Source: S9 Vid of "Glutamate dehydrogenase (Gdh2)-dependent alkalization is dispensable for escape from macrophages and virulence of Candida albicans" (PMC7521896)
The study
The authors examine glutamate dehydrogenase (Gdh2), an enzyme that removes ammonia from glutamate, in the fungus C. albicans. An existing model says that engulfed fungi release ammonia to neutralise the acidic phagosome (the compartment holding an engulfed cell), and that this promotes the switch from round yeast to elongated hyphae. They test whether Gdh2 matters for this.

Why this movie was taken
It follows mutant fungal cells lacking Gdh2 (gdh2-/-, strain CFG279) with mouse macrophages (RAW264.7 according to the methods). Before mixing, the fungi were labelled with the pH-sensitive dye pHrodo, brighter at lower pH, and coated with anti-Candida antibody. Single panel: DIC (grey) overlaid with pHrodo intensity in a rainbow scale (blue low, through green and yellow, to red and the top of the scale high). The methods give HBSS buffer, pH 7.4, 37°C. The printed clock runs from 0 to 222 min, about 2 min per frame. Scale bar 10 µm. The fungus-to-macrophage ratio is not stated for this movie.

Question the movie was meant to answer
What pH do gdh2-/- cells experience when with macrophages, and what shape do they take over time?

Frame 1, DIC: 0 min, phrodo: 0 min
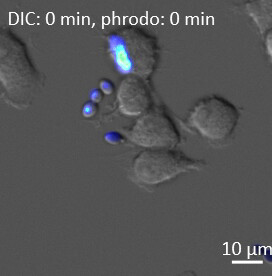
This system pits a phagocyte against a fungus that can change shape. RAW264.7 macrophages recognise the antibody coat on *C. albicans* through Fc receptors, wrap actin-driven membrane around the yeast and seal it in a phagosome. From other work, V-ATPase proton pumps and lysosome fusion then acidify that compartment. Gdh2 releases ammonia as it converts glutamate to α-ketoglutarate. If that ammonia neutralises the phagosome and so triggers hyphal growth, gdh2-/- cells should stay in acid and remain yeast; if they filament anyway, Gdh2-derived ammonia is not required.

At time zero, uptake is at different stages. Four oval yeasts lie outside the macrophages with mostly low pHrodo signal, as expected in pH 7.4 buffer, although one has a brighter spot, so dye loading probably varies between cells. One of the four sits at the tip of a thin extension from a macrophage, probably an early contact. The uppermost macrophage already carries an elongated, much brighter fungal group along one side, probably two or more yeasts in an acidifying phagosome, though a single image cannot prove that they are fully enclosed. No hyphae are evident, and the other macrophages appear empty. pHrodo intensity also depends on how much dye each cell carries, so changes within one cell will be the safest guide to pH.

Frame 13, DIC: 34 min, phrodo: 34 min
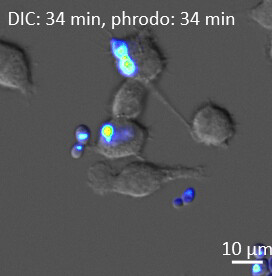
The central macrophage has captured yeast and acidified at least one of them. Three yeasts cluster at its edge by 4 min, its membrane spreads around them by 8 min, and when recording resumes at 20 min a compact yeast inside its outline already gives a far stronger pHrodo signal than it or its neighbours gave outside. Such a rise fits phagosome sealing followed by V-ATPase pumping and lysosome fusion, completed within the 12 min between those views. The signal stays high through 34 min, so this gdh2-/- cell shows no sustained neutralisation so far.

The fungal group in the uppermost macrophage now resolves into two joined, rounded cells and has brightened modestly, which supports continued acidity. The acidic yeast in the central macrophage has a small projection, perhaps a bud or early germ tube, but no clear hypha. Dim, defocused fungi over the same macrophage may be on its surface or newly engulfed. Loose yeast pairs drift in from outside, some with bright patches, probably uneven dye labelling.

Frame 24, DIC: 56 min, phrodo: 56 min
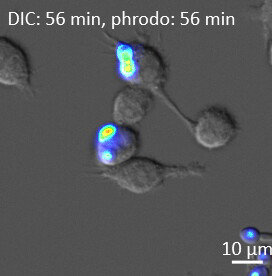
The central macrophage takes in a second meal while keeping its first one acidic. By 38 min it has thrown out a ruffled lamella toward the loose yeast pair beside it. Dim, defocused fungi, probably that pair, stay against this edge until 52 min. By 56 min the macrophage has rounded up and a compact, much brighter yeast lies at its margin. Sealing and proton pumping could explain this late jump, though return to focus may add to it.

The first engulfed yeast dips briefly in pHrodo signal, then recovers to slightly above its 34 min level, and the pair in the uppermost macrophage stays bright. Neither shows sustained neutralisation or a clear hypha.

Outside, a yeast near the frame edge bears a straight, unlabelled projection, probably a germ tube built after dye labelling. If so, gdh2-/- cells can begin filamenting in neutral buffer at 37°C. Because new wall would lack dye, the labelled projection noted at 34 min was more likely a pre-existing bud or an overlapping cell than a germ tube.

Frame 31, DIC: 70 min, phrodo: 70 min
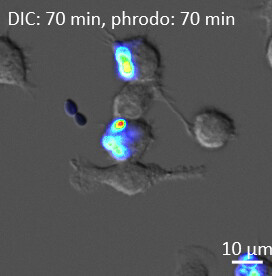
The central macrophage now carries its second meal, whose pHrodo signal jumps and then eases back. The lower yeast brightens to its peak by 58 to 60 min, as expected if the loose pair was sealed in and proton pumping began, but it falls to an intermediate level by 62 to 64 min. By 66 min a second body shows beside it, and at 70 min both glow at similar, intermediate levels. Because the macrophage's summed signal holds level after 60 min while the yeasts turn, rotation or focus explains the drop at least as well as a pH rise. The brightest yeast above them stays high, reaching the top of the scale at its centre. The pair in the uppermost macrophage only fluctuates. These gdh2-/- cells remain compact, with no clear hypha.

A joined yeast pair, probably mother and daughter, drifts in by 66 min with barely any pHrodo signal, a useful contrast from neutral buffer, allowing for unequal dye loading.

The macrophage below extends a broad, ruffled lamella, probably actin-driven exploration. At the frame edge, the outside yeasts gather into a brighter cluster against what may be another macrophage, suggesting uptake, and the germ tube can no longer be followed.

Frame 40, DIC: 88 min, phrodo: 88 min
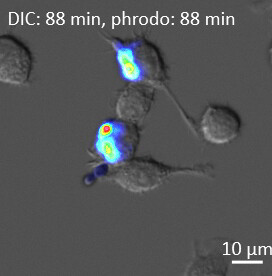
The central macrophage restores a strong pHrodo signal around its second meal while a new yeast pair reaches its edge. The lower yeast climbs from an intermediate level back to the one it had at 58 to 60 min, mostly after 82 min. V-ATPase pumping and lysosome fusion could drive this, though the macrophage also shifts and could simply bring this yeast back into focus. The yeast above it stays near the top of the scale, where small pH changes are hard to read. The pair in the uppermost macrophage only fluctuates. All remain compact, so there is still no sign of neutralisation or hyphae in these gdh2-/- cells.

The nearly dark pair reaches the gap between the central and lower macrophages by 74 min and pivots there. By 88 min thin protrusions lie beside it, yet its signal stays minimal: proximity to macrophages alone does not brighten pHrodo, probably because no sealed, acidified phagosome surrounds it. The lower macrophage meanwhile retracts its broad lamella on that side without engulfing the pair. The cluster at the frame edge leaves view; the uncropped recording of this field (S7 Vid) shows it held by another macrophage just outside, its pHrodo signal rising.

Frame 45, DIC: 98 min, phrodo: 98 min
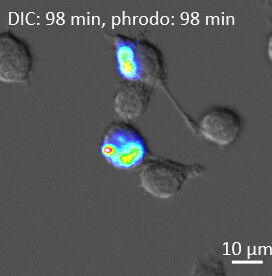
The central macrophage appears to take a third meal, drawing in the nearly dark yeast pair within about 6 to 8 min. It advances over the pair while rounding up: by 92 min one dim body is tucked under its lower edge, by 94 min only a faint patch remains at the margin, and from 96 min no separate yeast can be made out. Engulfment driven by actin and Fc receptors is likely, although the pair could still lie beneath the cell. Its pH cannot be read against the glow of its neighbours.

The earlier meals swing around together inside the macrophage, probably as its cytoskeleton reorganises during uptake. The brightest yeast dips at 96 min and regains its top-of-scale signal by 98 min, more likely a focus change than neutralisation. The lower bodies form a longer bright band, probably adjoining yeasts turned side-on, not a hypha. The uppermost pair also stays acidic and compact.

The lower macrophage shortens and rounds up, pulling away from the site where the pair lay.

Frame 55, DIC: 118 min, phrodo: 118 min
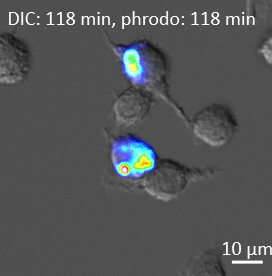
The central macrophage deepens the signal from its catch, then starts to move and spread again. Between 98 and 106 min the strongly pHrodo-positive area grows by about three quarters, mostly in the bodies bunching into a wedge, and it holds that size to 118 min. The third meal acidifying would produce this, but so would fungi packing together or turning into focus. The brightest yeast falls below the top of the scale at 112 to 114 min and is back there by 118 min, a round trip that looks more like a change of focus or orientation than ammonia release. Lasting proton pumping still outweighs any base the gdh2-/- cells make by other routes. Neither they nor the steady uppermost pair grows a hypha, two hours in.

The macrophage separates from its small upper neighbour and shifts several micrometres toward the lower one. By 118 min a thin sheet, probably its own actin-driven lamella, spreads at its lower edge. No loose yeast reappears, which favours engulfment of the third meal, though a pair carried beneath the cell remains possible. A faint patch opposite the bright yeasts waxes and wanes, perhaps a defocused fungus, and its pH cannot be judged.

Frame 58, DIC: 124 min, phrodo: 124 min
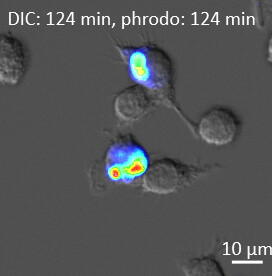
The central macrophage turns its spreading into slow crawling while its engulfed gdh2-/- cells stay acidic. Its lamella swings to the side facing away from the lower macrophage and the cell body follows by about 3 µm, consistent with actin pushing at a new leading edge. The brightest yeast slips just below the top of the scale by 120 min and stays there, while the neighbouring wedge gains a hotter core. Opposite changes in one moving cell fit reorientation or focus better than neutralisation, though small pH differences between phagosomes remain possible. These yeasts and the uppermost pair show no hypha.

At the upper frame edge, a straight, blunt, mostly unlabelled rod reaches further into view: a gdh2-/- hypha, its new wall lacking dye. In the uncropped recording of this field (S7 Vid), two joined yeasts, one with a germ tube seen outside by 64 min, were taken up from about 82 min by a macrophage just above the frame, and this hypha now lies along that macrophage's margin. Its parents' pHrodo signal is no stronger than in loose yeasts. The visible germ tube thus began in neutral buffer, and strong acidity around it afterwards is not shown. Part of the rod's advance is macrophage movement.

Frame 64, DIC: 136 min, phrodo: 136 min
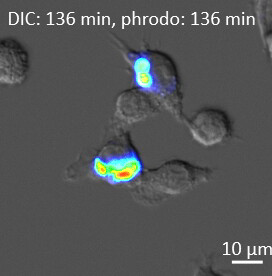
The central macrophage crawls about 5 µm further behind its lamella and gathers its acidic cargo into one side of the cell. The weaker signal in its other half joins the bright band by about 130 min, leaving that half nearly clear, probably because phagosomes are being moved together along the cytoskeleton. Its first-engulfed yeast loses pHrodo signal until about 132 min, then partly recovers, while its neighbours dip and reheat into an elongated core. Such reversals during cell movement favour reorientation or focus change over lasting neutralisation. The core lacks a hyphal outline and probably represents adjoining yeasts.

The uppermost pair shows two clear round bodies. One dims slightly, so a small pH rise, bleaching or focus change is possible, but neither yeast elongates.

The lower macrophage flattens and spreads a new lamella. At the upper frame edge, the hypha's end moves several micrometres further in and tapers beside a rounded cell. The taper and the broader structure around it are the margin of the macrophage that holds the hypha, as the uncropped recording (S7 Vid) shows: the hypha stiffens one flank of that macrophage and a second one seems to run along the other.

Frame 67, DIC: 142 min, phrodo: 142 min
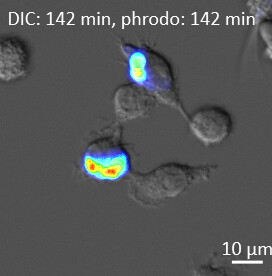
The central macrophage changes its direction of exploration while keeping its engulfed gdh2-/- cells acidic. Its leading lamella on the side facing away from the lower macrophage withdraws by 142 min as the body rounds up and moves about 3 µm that way, leaving a thin link to the lower macrophage. Ruffles now spread toward the small upper neighbour, suggesting that actin assembly has shifted there. Inside, the first-engulfed yeast dips at 138 min, then climbs back near the top of the scale, while the neighbouring core stays high. This recovery further weakens neutralisation as an explanation for its earlier fall; no hypha emerges.

The uppermost pair remains compact and acidic. Weak pHrodo signal through its macrophage could be released dye in endolysosomes or defocused light.

At the upper frame edge, the macrophage holding the hypha collapses within 2 min: smooth at 136 min, it is shrunken and granular at 138 min, leaving the hypha exposed as a filament at least 18 µm long. From 140 min the filament lifts out of focus and sweeps outward as a faint fan. *C. albicans* is known to kill macrophages by pyroptosis (PMC4888881), and pushing hyphae can also injure them, but nothing here reports which happened.

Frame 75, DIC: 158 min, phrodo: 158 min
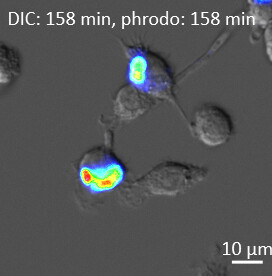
The hypha freed from the collapsed edge macrophage swings back down and touches the uppermost macrophage. It is faint and out of focus at 150 min, sharp at 152 min, and reaches that macrophage by 154 to 156 min. About 25 µm of it shows, grown well before this, with round, vacuole-like inclusions and only sparse pHrodo specks. Its parent yeasts sit on the collapsed macrophage with an intermediate signal, well below the central macrophage's yeasts, so strong acidity around this filamentous cell is not shown.

As the central macrophage moves about 4 µm away from its small upper neighbour, a stiff, straight rod some 6 µm long stands out from it. This could be a germ tube with dye-free new wall, although a retracting membrane tether remains possible. Its first-engulfed yeast reaches the top of the scale again and its neighbours stay bright. If the rod is fungal, gdh2-/- cells may be filamenting without measurable neutralisation. The uppermost pair remains acidic and rounded.

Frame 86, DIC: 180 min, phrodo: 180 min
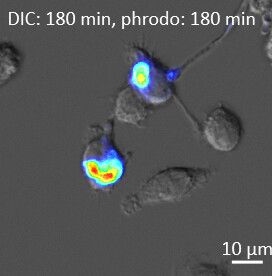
The engulfed gdh2-/- cells stay acidic while their macrophages remodel around them. In the central macrophage, two cores hold at or near the top of the pHrodo scale, so continued proton pumping still prevails at three hours. Weak signal spreads into the base of its rod by 162 min and toward the tip by 180 min, perhaps because acidic phagosome or dye-bearing endolysosomes extend along it. The rod stays straight, as a germ tube would, but does not clearly lengthen over 22 min, so a macrophage protrusion is equally plausible. The cell body rises around its base and loses contact with the lower macrophage.

The long hypha still links the collapsed edge macrophage to the uppermost one, but it looks thinner and bends from about 166 min. Lost turgor, a change of focus or loss of surrounding macrophage membrane could each explain this. A weakly pHrodo-positive body gathers from 166 min where its far end meets the uppermost macrophage, possibly dye-bearing endolysosomes delivered to membrane closing around the hyphal end. The uppermost pair now overlaps into one compact shape, probably by rotating, and remains acidic.

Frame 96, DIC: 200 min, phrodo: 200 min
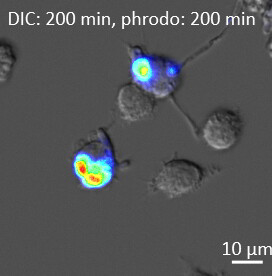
The central macrophage keeps its gdh2-/- cells strongly acidic at 200 min. One core peaks around 190 min while its partner dips, then both reach similar high levels, so reorientation or focus still explains these swings better than neutralisation. As the macrophage backs away from its small upper neighbour, the stiff, blunt rod moves with it, its base enclosed by a tapering cell margin, while only a fine thread spans the gap by 194 min. This argues against the whole rod being a stretched tether and modestly favours an engulfed germ tube, but it does not lengthen. A second, blunt, unlabelled projection extends toward the lower macrophage to several micrometres, either another germ tube or a macrophage protrusion.

The uppermost macrophage advances over the weakly pHrodo-positive body at the end of the long hypha, so that by 200 min the body lies within its outline. This would fit a macrophage starting to engulf a hypha too long to enclose, though simple spreading is possible; its own yeasts remain acidic and compact. The lower macrophage retracts its tail, mostly by 186 min, and rounds up, probably through actomyosin contraction.

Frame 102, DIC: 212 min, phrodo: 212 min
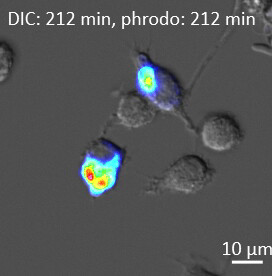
The central macrophage keeps its gdh2-/- cells acidic while pulling in its outline. One core climbs to the top of the pHrodo scale by 212 min and its partner dips slightly, so the fungi still show no sustained neutralisation. The second projection shrinks by 204 to 206 min and is gone by 208 min. Because a fungal wall cannot retract, it was probably a macrophage protrusion, unless it tilted out of view. The stiff rod also disappears into the outline by 208 min, leaving an oblique, straight edge lined by stronger pHrodo signal. The macrophage may have retracted a protrusion or folded a germ tube inward; my earlier lean toward a germ tube is weaker.

The small neighbour and central macrophage are linked by a flexible, curling strand from 208 min. The uppermost macrophage loses its separate weakly pHrodo-positive body by 204 min, perhaps by dispersal or defocus, then elongates as its tether thickens; its yeasts stay compact and acidic. At the frame edge, a blunt, unlabelled rod appears, possibly a hypha of unknown pH.

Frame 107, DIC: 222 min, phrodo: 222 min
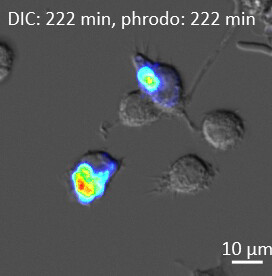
A gdh2-/- hypha grows in at the frame edge: a smooth, blunt, unlabelled rod of even width advances steadily by about 5 µm in 10 min, while the granular cell beside it barely moves. Tip growth, with secretory vesicles adding dye-free wall, fits this. The 0.5 µm/min is close to the mean of 0.42 µm/min measured for *C. albicans* hyphae at 37.5°C (PMC7643834). In the uncropped recording (S7 Vid) the shaft stays still while the tip advances, so sliding is not needed. There the hypha runs nearly 60 µm back, mostly bare in pH 7.4 buffer, to a cluster of yeasts and macrophages outside this frame; its parent and the pH around that cell cannot be resolved.

The engulfed cells end the movie acidic and without clear hyphae. In the central macrophage, the two cores merge into one band and the peak falls slightly, while an adjoining lobe brightens, again suggesting reorientation. The uppermost pair is steady. Without wild type here, persistent acidity cannot be attributed to Gdh2 loss.

The central macrophage crawls about 4 µm further away; its link to the small neighbour is gone by 214 min, and that neighbour re-extends a curled protrusion by 220 min.

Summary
Macrophages engulf antibody-coated *C. albicans*, and in other work V-ATPase pumping and lysosome fusion then acidify the phagosome; pHrodo on the fungal wall reports that acidity. At 0 min the uppermost macrophage already carries a bright fungal group, while yeasts outside are mostly dim. The central macrophage captures yeast by 8 min and contains a strongly pHrodo-positive one by 20 min. It probably takes a second meal by 56 min, whose signal peaks, eases and recovers by 88 min. A nearly dark pair waits at its edge at 88 min and disappears into or beneath it by 96 min.

From then on, the central macrophage rounds, crawls and gathers its fungi together. Their signal dips and recovers but stays high to 222 min, and the uppermost pair also remains bright. Neither group forms a clear hypha, and the rod on the central macrophage stays ambiguous. Two hyphae enter from outside. One belongs to a yeast pair held by a macrophage above the frame, which collapses at 138 min; the freed hypha meets the uppermost macrophage by 156 min. The other grows in at the frame edge from 204 to 222 min at about 0.5 µm/min.

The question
The movie answers partly. The gdh2-/- cells that can be followed inside macrophages experience sustained acidity: compare the dark pair outside at 88 min with the bright engulfed yeasts at 88, 124, 180 and 222 min. Without calibration, the signal gives no pH value, and dye loading, focus and top-of-scale readings hide small changes.

The strongly acidic cells remain compact, though bright, overlapping signal could conceal short germ tubes. The two hyphae show that Gdh2 is not needed for filamentation. They do not show filamentation in acid: in the uncropped recording (S7 Vid) a germ tube of the first pair was visible outside before uptake and the parents' pHrodo stayed low to intermediate, while the second hypha's parent is unresolved. Other work finds that hyphal growth can begin in acidic phagosomes and that ammonia leaks out too fast to neutralise them (PMC6134096). Without wild type, this movie cannot show whether Gdh2 loss causes either the acidity or the compact shape.

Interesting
First, the central macrophage probably feeds three times while its small upper neighbour, close to the same yeasts, never shows fungal cargo. This could reflect differences in Fc receptor level or activation, or chance contact. I am fairly sure of the difference but not its cause; tracking many cells with receptor staining would test it.

Second, weak pHrodo signal spreads through the uppermost macrophage, clearly by 180 min. Dye-bearing wall fragments may enter endolysosomes, a moderately likely idea, although defocused light could contribute. Confocal imaging with LAMP1 and a pH-insensitive wall dye would distinguish them.

Third, the macrophage at the upper edge collapses within 2 min at 138 min, while the central one, full of compact acidic yeasts, survives to 222 min. Hyphae may decide which macrophage dies, by mechanical injury or pyroptosis, but this is one cell of each kind. A membrane-integrity dye and a caspase-1 reporter, with hyphal length measured in many macrophages, would test it.

